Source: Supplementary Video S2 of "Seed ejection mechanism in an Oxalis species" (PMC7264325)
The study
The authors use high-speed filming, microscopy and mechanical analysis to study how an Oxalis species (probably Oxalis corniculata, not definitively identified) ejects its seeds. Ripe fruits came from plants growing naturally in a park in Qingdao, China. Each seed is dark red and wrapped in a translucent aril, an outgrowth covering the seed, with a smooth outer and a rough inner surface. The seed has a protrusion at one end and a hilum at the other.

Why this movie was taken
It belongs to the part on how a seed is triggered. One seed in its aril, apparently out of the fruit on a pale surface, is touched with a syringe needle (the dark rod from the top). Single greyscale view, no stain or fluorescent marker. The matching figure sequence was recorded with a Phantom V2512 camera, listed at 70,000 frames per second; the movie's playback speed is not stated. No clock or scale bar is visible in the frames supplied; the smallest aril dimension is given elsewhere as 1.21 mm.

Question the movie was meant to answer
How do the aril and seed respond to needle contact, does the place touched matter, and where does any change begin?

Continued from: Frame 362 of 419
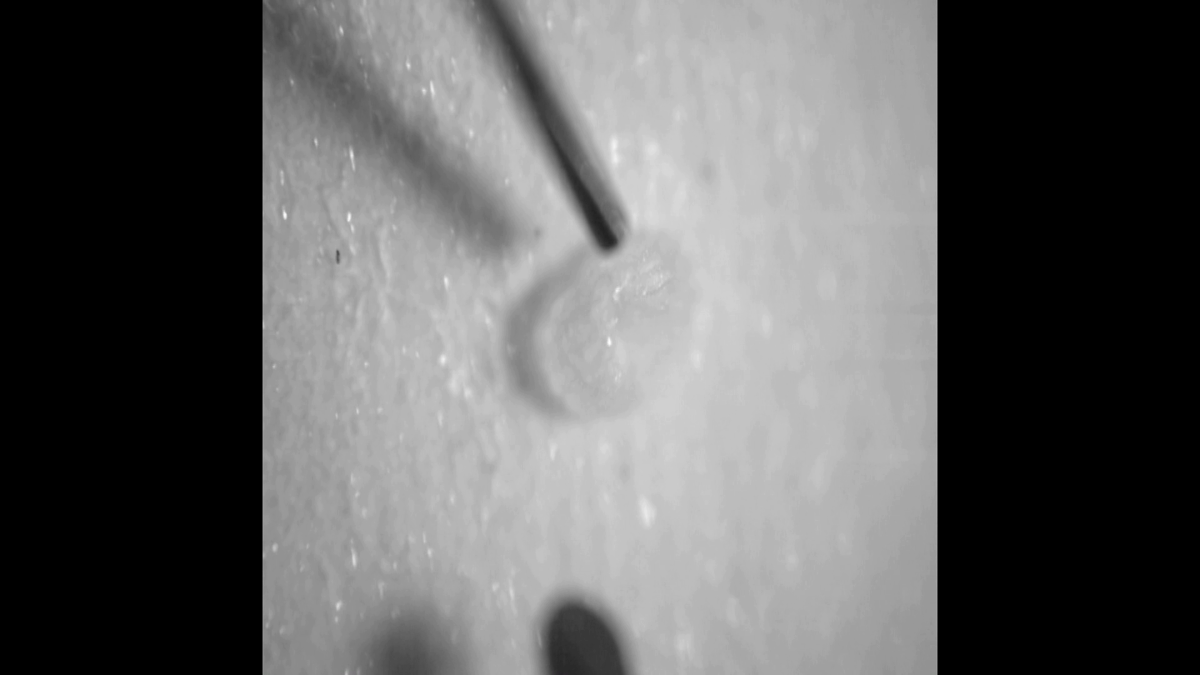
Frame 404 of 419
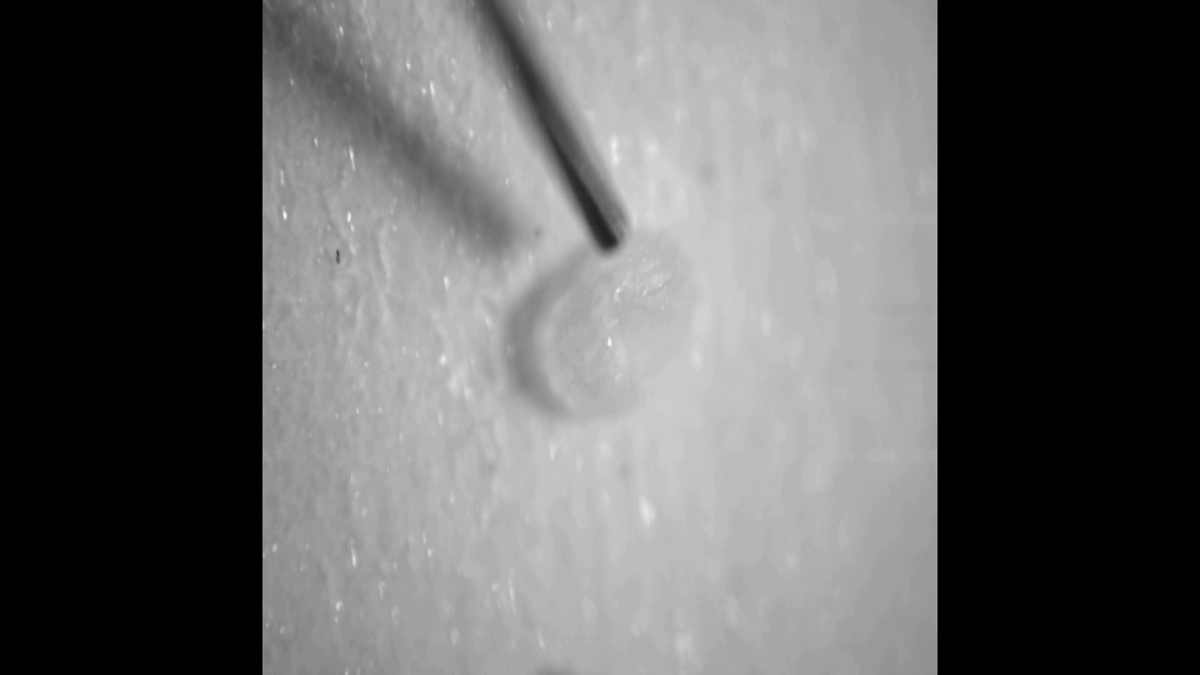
The seed completes its escape on momentum alone, about 500 microseconds of further coasting if each distinct frame is one camera frame. Its trailing end advances fairly steadily until only a faint trace remains in view, at a pace close to the earlier travel of the seed's centre. Nothing therefore suggests strong air drag, although rotation of that end makes this a rough test. Before it is lost, the shadow draws slightly farther toward the needle side from the seed, adding modest support for a slow rise, but both are too cut off to judge spin.

The spent aril keeps its rounded, everted outline beside the still needle, with neither rebound nor closure. That fits a coat that has spent its stored strain and is mechanically stable inside out: the tissue probably stays hydrated, but its cells no longer work against an unsplit outer layer. How far the cells themselves survive cannot be seen here.

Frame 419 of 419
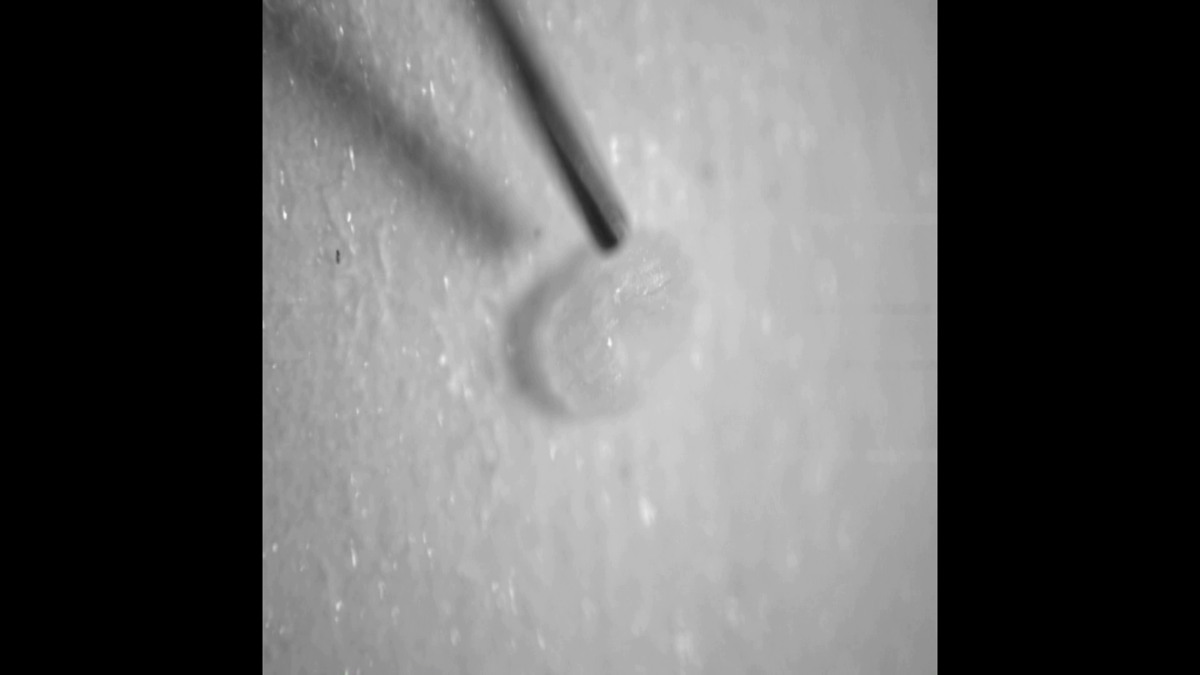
The aril has come to mechanical rest, and the seed is gone: its last trace at the edge of the field disappears early in the interval. The everted lobe keeps its outline, crinkled surface and crescent shadow, with no recoil, creep or closure. The stored strain that could drive fast motion has therefore probably been spent. If each distinct frame is one camera frame, this covers only about 190 microseconds, too short to reveal slow water loss, wilting or wound responses in the tissue.

Across this trial, the aril opened beside the needle, peeled back and threw out a spinning seed, while the spent coat stayed behind. That supports local contact setting off a release powered by the aril itself, although firm contact was never clear. Whether other sites would trigger it as readily needs trials with different contact points and comparable force.

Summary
The aril works as a preloaded elastic coat around the seed. In Oxalis generally, turgid aril cells are thought to strain it until a split releases the stored energy; turgor and strain were not measured here. At frame 89 the coat is still essentially closed, with the needle at or near one shoulder and a small bulge of aril beside its tip. That bulge begins to grow at about frame 98, and by frame 125 the coat has opened beside the needle and along the far flank. The aril peels back while the seed barely moves, then unseats it by about frame 143, roughly 0.21 ms later. Times assume that each distinct frame is one camera frame at 70,000 per second; every sixth movie frame is a repeat and is not counted. From frames 154 to 169 the seed turns, rolls and draws away. By about frame 196 it is probably in free flight, and by frame 265, some 1.7 ms after frame 125, a clear gap separates it from the aril. It coasts at very roughly 1 to 1.5 metres per second in this view, assuming a typical seed size, while its widening shadow gap and softening edges suggest slow rise. It is gone soon after frame 404, about 3.3 ms after frame 125. The spent, everted aril stays behind, unchanged at frame 419.

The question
The movie answers this partly. The first visible change is growth of the bulge beside the needle tip (about frames 98–104). The aril then opens there, tears along the far flank to the tapered end by frame 125, and peels back toward the needle side through frame 143. The seed responds passively: it is unseated, spun and thrown. Because the needle does not visibly move, the aril's own recoil probably powers this. Local contact as the trigger is likely but not proven: the needle is already in place when the scene begins, no clear dent or moment of contact is visible, and the hidden side could have split earlier. Whether the place touched matters is not answered: this is one trial at one site, with no measured force, and the hilum and protrusion cannot be identified reliably.

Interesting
1. The seed both rolls and turns end for end (frames 154–362), with roll near 350 turns per second if distinct frames match camera frames. An off-centre push probably diverts energy into spin, which could affect range or landing. Confidence is high for spin, moderate for the rate. Two synchronised cameras and tracked marks could measure both energies.

2. The spent aril shows almost no rebound from frame 241 to 419. Its everted form may be a stable shape in which wet tissue damps motion quickly. Confidence is high for stillness, low for the cause. Testing could mean forcing spent arils closed, and comparing arils after changing turgor with osmotic solutions.

3. The seed leaves while the aril stays by the needle and surface. In the paper's movies of seeds leaving the fruit (Videos S1 and S3), the pale, everted aril is itself thrown out through the slit and tumbles away, in S1 clearly after the seed. The difference may arise because the surface or needle holds the aril here, whereas in the fruit it can push off the fruit wall. Confidence is high that the outcomes differ, low for the cause, because adhesion or needle contact is unseen. Releases from sticky, slippery and freely suspended mounts, with seed and aril speeds measured, would test it.

